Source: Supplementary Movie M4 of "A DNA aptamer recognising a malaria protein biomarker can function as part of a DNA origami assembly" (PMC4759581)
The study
The authors build a flat DNA rectangle (DNA origami, about 90 × 60 nm) from M13 DNA and short staple strands. Twelve staples along one edge carry, after a 20-thymidine linker, an aptamer selected against the malaria protein Plasmodium falciparum lactate dehydrogenase (PfLDH), a tetramer about 9 nm across. They test how the aptamers behave once built into the origami.

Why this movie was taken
It is one of a set of high-speed atomic force microscopy (AFM) films of aptamer-carrying origami, made without or with PfLDH; according to the text this one belongs to the set with PfLDH. There are no cells and no fluorescent markers: colour shows height, brighter being higher. Single panel; axes in nm, field about 250 × 250 nm. A clock is printed in the frames, from 0 s to 16 s over 17 frames, about 1 s apart. The exact protein concentration for this film is not stated.

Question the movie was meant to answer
Where is raised material seen relative to the origami rectangle, and does its position or number change over time?

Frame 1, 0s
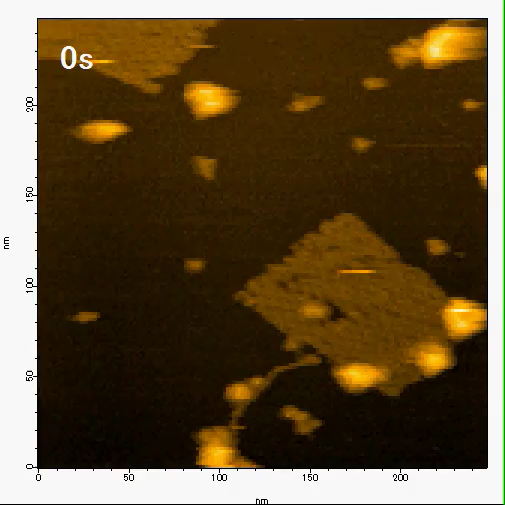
The origami is a single-layer DNA sheet in which staple strands fold the M13 scaffold into a rectangle. Along one edge, twelve aptamers hang on flexible T20 linkers, so each can swing several nanometres from its anchor. PfLDH, the tetramer they were selected to bind, makes lactate and regenerates NAD⁺ for the parasite's glycolysis. Its four similar subunits could in principle let one protein engage more than one aptamer. The film probes whether protein gathers at the aptamer edge and stays there.

At the start, one nearly whole origami lies flat, with a small hole in its face and a second sheet partly in view. Three tall bodies sit at its margin: two along or at the end of one short edge, the third on the adjoining long edge near their shared corner. This clustering fits PfLDH held by aptamers, but which edge carries them is not marked, and similar bodies lie free on the support, so chance adsorption remains possible. The bodies look wider than 9 nm, probably from tip broadening or clustering. A lower bump rests beside the hole. A thin strand, probably loose scaffold DNA, runs from near a notch in the long edge to other raised material. One frame cannot show how long any contact lasts.

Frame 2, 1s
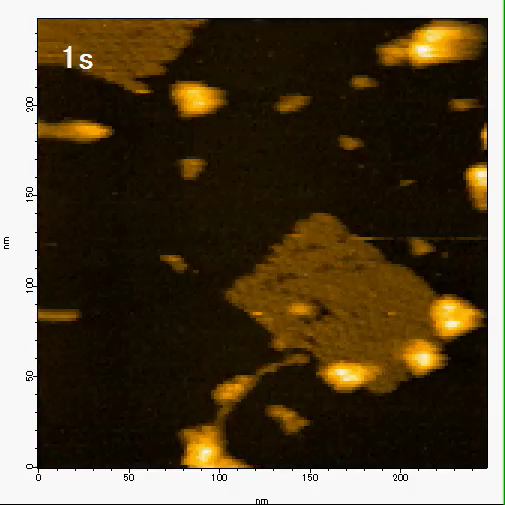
All three margin bodies stay on the origami for this first second, with none gained or lost and no clear move along the edges. The sheet, bodies and free material all shift together by several nanometres, which is stage drift, not the origami travelling. A protein this size loose in water would diffuse across the field within milliseconds, so anything imaged repeatedly in one place must be held by something. Aptamer binding could do that at the margin, but most free bodies also keep their places on the support, so one second of persistence does not yet separate binding from adsorption.

The outermost margin body now shows two peaks, which might be two proteins side by side or subunits of one, though tip shape could also produce this. The low bump beside the hole and the strand also persist. A streak on the sheet's face has vanished; a single scan line cannot distinguish fleeting protein contact from tip noise.

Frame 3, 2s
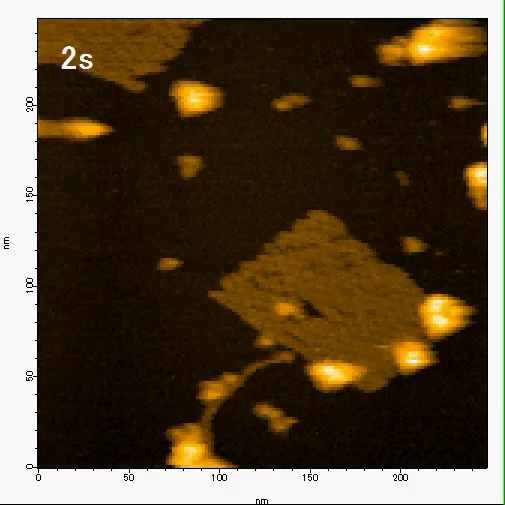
The three margin bodies stay attached through a second interval, with no arrival, departure or clear movement along the origami edges. They shift with the sheet, but free bodies at the same height in the scan shift just as far. That displacement grows from about 1 nm at the top of the field to about 8 nm at the bottom, so drift during scanning skews the sheet's outline and the DNA is not visibly bending. The persistence still fits aptamer-held PfLDH, yet support-adsorbed material lasts equally well.

The outermost body keeps its two peaks, roughly 10 nm apart, while its neighbour shows one. A double tip should duplicate both, so two adjacent proteins now seem more plausible, though unproven.

The hole now looks longer, opening roughly along the sheet's helical grain, and the lobe beside the notch stands out more. Helices may be separating or fraying where staples are missing or loose, but tip contact or drift could also sharpen these gaps.

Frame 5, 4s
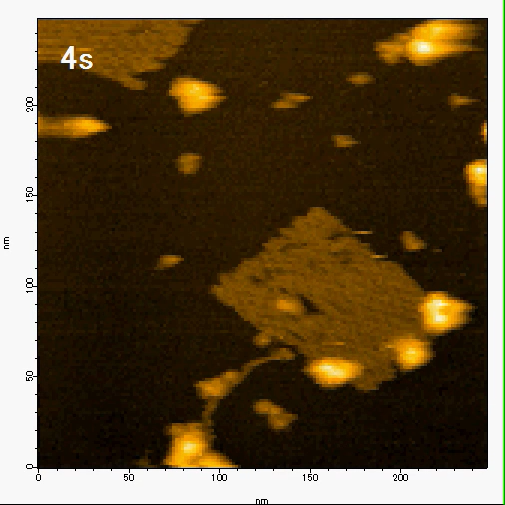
The three margin bodies remain on the origami through 4 s, with no exchange or clear movement along its edges. The sheet and nearby free material still shift together by only about 2 nm. Each contact therefore outlasts about four seconds, or is remade faster than the scan can show, which fits aptamer-held PfLDH but still does not exclude adsorption. A faint speck on the open support, first seen at 1 s, is absent at 3 and 4 s, so weakly held material can leave, be swept off by the tip or move too fast to image. It is much lower than the margin bodies, so it is a poor control for them.

Brief one-line streaks appear on the sheet at 3 s, then at its body-free long edge at 4 s. They could be fleeting protein contacts or tip noise, and none becomes a lasting body.

The hole looks shorter at 3 s and longer again at 4 s, so its earlier lengthening was probably imaging flicker, not progressive fraying. A free body also briefly shows two peaks, weakening the case for two proteins in the outermost body.

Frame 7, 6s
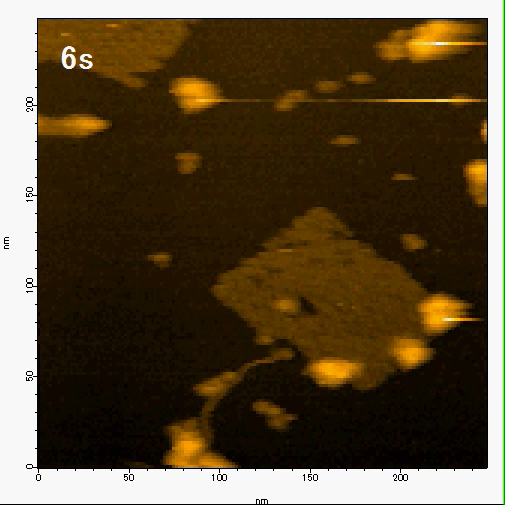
All three margin bodies keep their places on the origami to 6 s, with no lasting gain or loss. Drift has nearly stopped, so their steadiness is now easier to judge: any tethered motion must be small or average out within a scan. At 5 s the inner of the two short-edge bodies, the one closer to the long-edge body, has a lobe reaching about 10 nm onto the sheet across several scan lines, gone by 6 s. It could be a brief second protein contact or a bound protein swinging on its T20 linker, but one frame cannot exclude tip interaction.

Low material on the support is less settled. By 6 s one small speck has shifted about 5 nm while the sheet stays put, and two low specks appear on open support. One is new; the other sits where a speck lay at 1–2 s and was missing from 3 to 5 s, so this spot may hold the same fragment loosely or catch passing ones. They may be short DNA or protein pieces, and none has joined the origami. Taller free bodies remain in place, so adsorption still competes with aptamer binding as the explanation. The bodies' apparent lowering at 6 s is probably a rescaled height display, since the sheets dim too, and does not indicate protein loss.

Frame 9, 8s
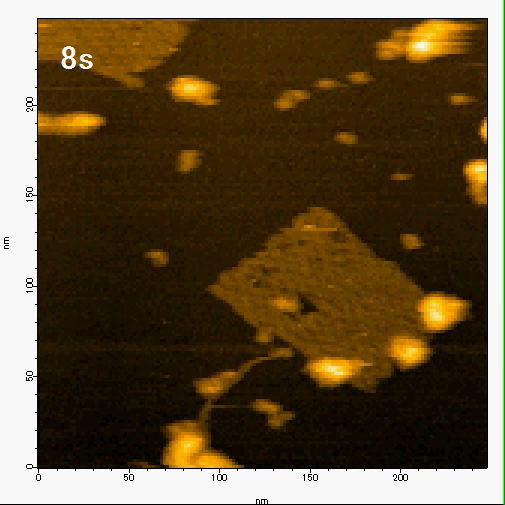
The three margin bodies stay docked through 7 s and 8 s with no clear exchange, so each contact has now lasted about eight seconds or is remade between scans. The lobe seen at 5 s has not returned as a lasting second contact; only a thin line extends from the long-edge body onto the sheet at 8 s, too brief to assign to a moving protein. The outermost body's two peaks are hard to separate at 8 s, so they remain weak evidence for two proteins.

A tall free body on the support shrinks between 6 s and 7 s, just after a scan streak crosses it. It loses material along one side, roughly a quarter to a third of its raised volume, and is still reduced at 8 s. Probably the tip knocked off or rearranged part of a loosely built cluster, so persistence of a tall body does not mean that all its material is firmly held.

The two low specks seen at 6 s persist, probably adsorbed to the support. Support-held material therefore also lasts, and aptamer binding remains likely but unproven. Sheets and bodies brighten together at 8 s, supporting display rescaling over protein gain. The hole and strand remain essentially unchanged.

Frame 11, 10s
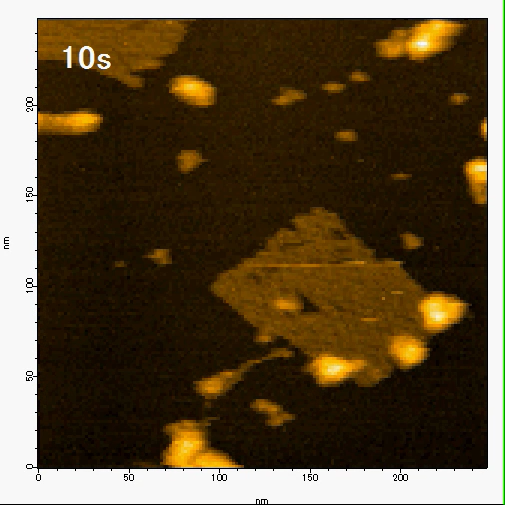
All three margin bodies stay docked through 10 s with no exchange or clear sliding, so the protein-like material on the origami outlasts some DNA contacts nearby. The thin strand's lower segment, which linked a bump to the large free cluster, is faint at 9 s and reduced to scattered traces at 10 s, while the segment nearest the sheet stays. Single-stranded scaffold is flexible and probably holds weakly to the support, so this stretch may have lifted off, begun moving too fast to image, or been pushed by the tip; a break is not shown.

The short edge opposite the one carrying two bodies looks notched at 10 s, but only on one side of a bright scan line that crosses the sheet. The early drift passed through the field from bottom to top, so the scan probably climbs in that direction and the notched part was imaged after the line. Helices appear to end at this edge, so a hard tip contact at the line may have begun to fray them. A brief change in imaging force could still mimic this, although the second sheet's margin, imaged later in the same scan, is not rougher than before. Most free material also keeps its place, leaving adsorption unexcluded.

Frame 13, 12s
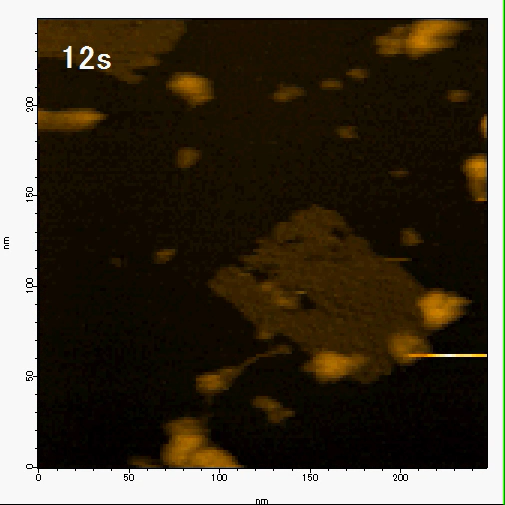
Two structures give way in this interval: the origami sheet, then one of the bodies at its margin. By 11 s a cleft, missing from the intact sheet below the bright line at 10 s, runs inward from the short edge opposite the one carrying two bodies. It opens roughly along the helical grain, over about 80 nm², with small gaps near the adjoining corner, and most of this recurs at 12 s. Neighbouring helices have probably parted where staple crossovers were lost or missing, and the tip is a likely cause because the bright line crossed just beside this place. A new bump about one extra sheet-thickness high lies between the cleft and the older bump; it may be displaced DNA.

At 12 s a one-line spike crosses the inner short-edge body, and in the lines imaged after it the body stands clearly lower than at 11 s, against the sheet's own height. The general dimming is display rescaling, since the outermost and long-edge bodies keep their height relative to the sheet, but this body's loss is real. The tip probably knocked off a protein or part of a cluster; tilting or flattening is less easily excluded from one scan. In other work, high-speed AFM tips could pull even streptavidin from biotin on origami, more readily from single than double attachments (PMC7496922).

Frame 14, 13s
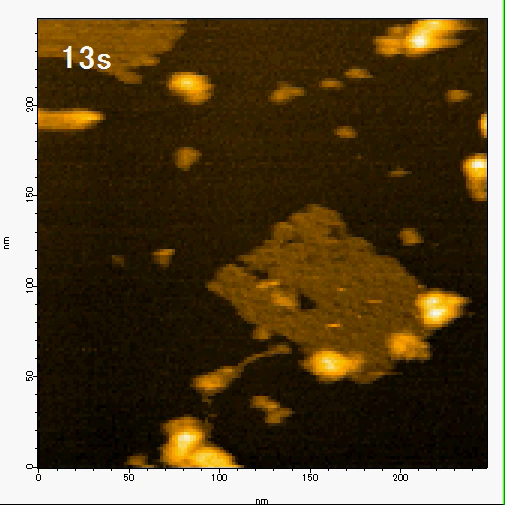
The inner short-edge body stays reduced after the spike, so the change at 12 s was not a passing imaging error. At 13 s it holds only about half its earlier volume above the sheet, its top has dropped from roughly 3.6 to 2.6 sheet-thicknesses above the support, and its outer rim is gone. The remainder sits slightly further onto the sheet. A protein or part of a cluster has probably been removed, leaving a piece held by aptamers or adsorbed to the sheet; collapse alone would not readily explain so much missing volume. The outermost and long-edge bodies recover their former brightness as the display rescales, which makes the inner body's loss stand out.

The origami's damage has stopped spreading for now. The cleft is narrower than at 11 s and has not joined the old hole, and the gaps near the adjoining corner are fainter. Surrounding staple crossovers and support contact probably hold the rest of the sheet flat. The new bump beside the cleft is still about as high, though drawn out along the scan, which fits displaced DNA that is loosely held.

Several brief streaks cross the sheet's face, but none is a lasting protein contact. Scattered traces still mark the strand's lower path, so that segment is more likely loosely held and mobile than lost.

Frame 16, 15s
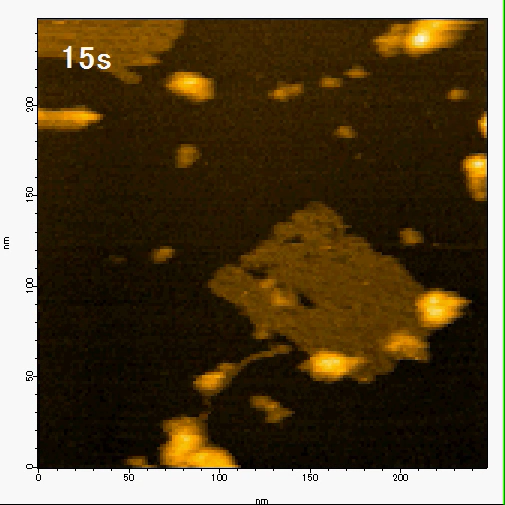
The origami keeps bodies at all three margin sites through 15 s, but the inner short-edge one stays low and spread. Its volume above the sheet is now a little under half of what it was before the spike, with no sign of refilling, so no protein large enough to restore it has bound there in three seconds. The outermost and long-edge bodies keep their heights and places. One low speck on the open support, present since 6 s, is absent at 14 and 15 s, so weakly held material still leaves or is swept away. Taller free bodies remain, so adsorption is still a rival to aptamer binding.

The cleft stays open without reaching the old hole, while one of the small gaps near the adjoining corner is no longer resolved. Some parted helices may have settled back together, although gaps this small also flicker. The bump that appeared with the cleft persists next to the older one; displaced DNA fits its timing, but trapped protein is possible.

The strand's lower segment appears as jagged, line-by-line fragments at 14 s and short pieces at 15 s, supporting a loosely held, moving strand. The dimming at 14 s accompanies a one-line spike on the free cluster and reverses, so it is not protein loss.

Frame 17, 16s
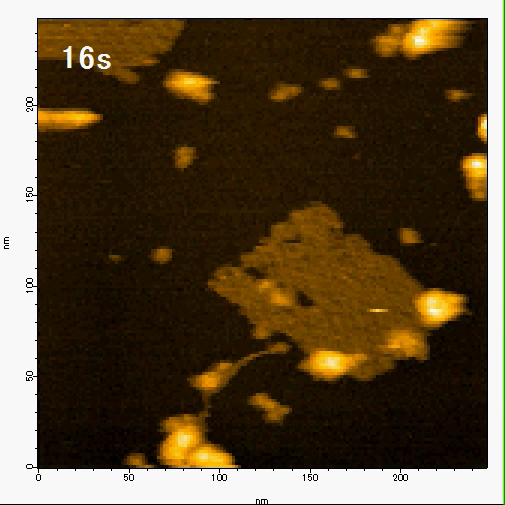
The origami ends at 16 s with bodies still at three margin sites, but not all of them intact. The outermost and long-edge bodies have kept their size and place for the whole film, or are remade between scans. The inner short-edge body is the lowest yet, at about 40% of the volume it had before the 12 s spike, and nothing has refilled it. Strong holding by aptamers fits the first two, but tall free bodies persist on the support as well, so lasting presence alone does not identify aptamer binding. The three sites occupy two adjoining edges while the aptamers line only one, and a T20 linker stretches about 13 nm at most. Whichever edge is the aptamer edge, at least one body is probably adsorbed or at the limit of tethered reach.

The strand's lower segment again runs almost unbroken from its bump to the free cluster, so it was probably loose and moving too fast to trace, not cut away. The cleft, the bump beside it and the remaining gaps hold their shape, so the sheet is still locally damaged but stable. The one-line streak on its face may be a fleeting contact or tip noise.

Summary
DNA origami is a sheet of parallel helices joined by staple crossovers. Along one edge, aptamers on T20 linkers offer binding sites for PfLDH, whose four similar subunits could engage more than one aptamer. From 0 to 16 s, one sheet keeps tall bodies at three margin sites: two on a short edge and one on the adjoining long edge near the shared corner. None slides along an edge and none is added, and most apparent movement before about 5 s is shared drift. Two of them also keep their size. The third, the inner short-edge body, loses about half its volume at 12–13 s, as a scan spike crosses it, and is not refilled. Stable presence fits aptamer-held PfLDH, but tall free bodies persist on the support too, so adsorption competes.

The DNA also changes. By 11 s a cleft opens at the opposite short edge, beside a bright scan line at 10 s, and a raised bump appears next to it. The cleft partly narrows and stays open to 16 s without reaching the older hole, so surrounding crossovers and the support probably hold the sheet together. A strand, probably loose scaffold, is faint or broken into traces along its lower segment from 9 to 15 s and is nearly continuous again at 16 s.

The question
Raised material sits mainly at the margin: three tall bodies around one corner region, on two adjoining edges. A low bump lies beside the interior hole, and other material lies free on the support. The number of margin sites and their places relative to the sheet stay the same (compare 0, 8 and 16 s), but the amount of material at one site falls: the inner short-edge body drops from about 3.6 to 2.6 sheet-thicknesses above the support (compare 11 and 13 s). A second small bump joins the interior one when the cleft opens, and low specks come and go on the support. The movie answers clearly where material is seen, but only partly whether aptamers hold it: the aptamer edge is unmarked and there is no protein-free control here. In a companion film (Movie M5) of a similar rectangle, a row of low bumps runs just inside a short edge, and a new tall body appears in line with it at 35 s and stays to the end at 79 s. That makes the short edge with two bodies the better candidate here, though no such row is resolved in this film.

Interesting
1. The inner short-edge body loses material as the spike crosses it, in lines probably imaged after it, while its neighbours keep their heights. A tall free body similarly loses a quarter to a third of its volume after a streak at 6 s. Both may be clusters with loosely held parts. Elsewhere, high-speed AFM tips dislodged streptavidin from biotin on origami, more easily when it had one attachment than two (PMC7496922), so the survivors may be held at several points. Confidence is high for the loss, moderate for the tip as cause, low for what was removed. Test: calibrated volumes at several tip forces, on origami with one or several aptamers.

2. The cleft opens where small pits already lay at 0, 4 and 8 s. Missing staples may have left a weak site that the tip then widened, and the bump that appears with it may be the displaced DNA. I am fairly sure of the location, less of the cause. Test: vary tip force and staple excess, and count clefts at pitted and intact sites.

3. The loose strand's lower segment fades and recovers, suggesting reversible support contact. Confidence is moderate. Test: vary magnesium, or add complementary oligonucleotides to stiffen it.

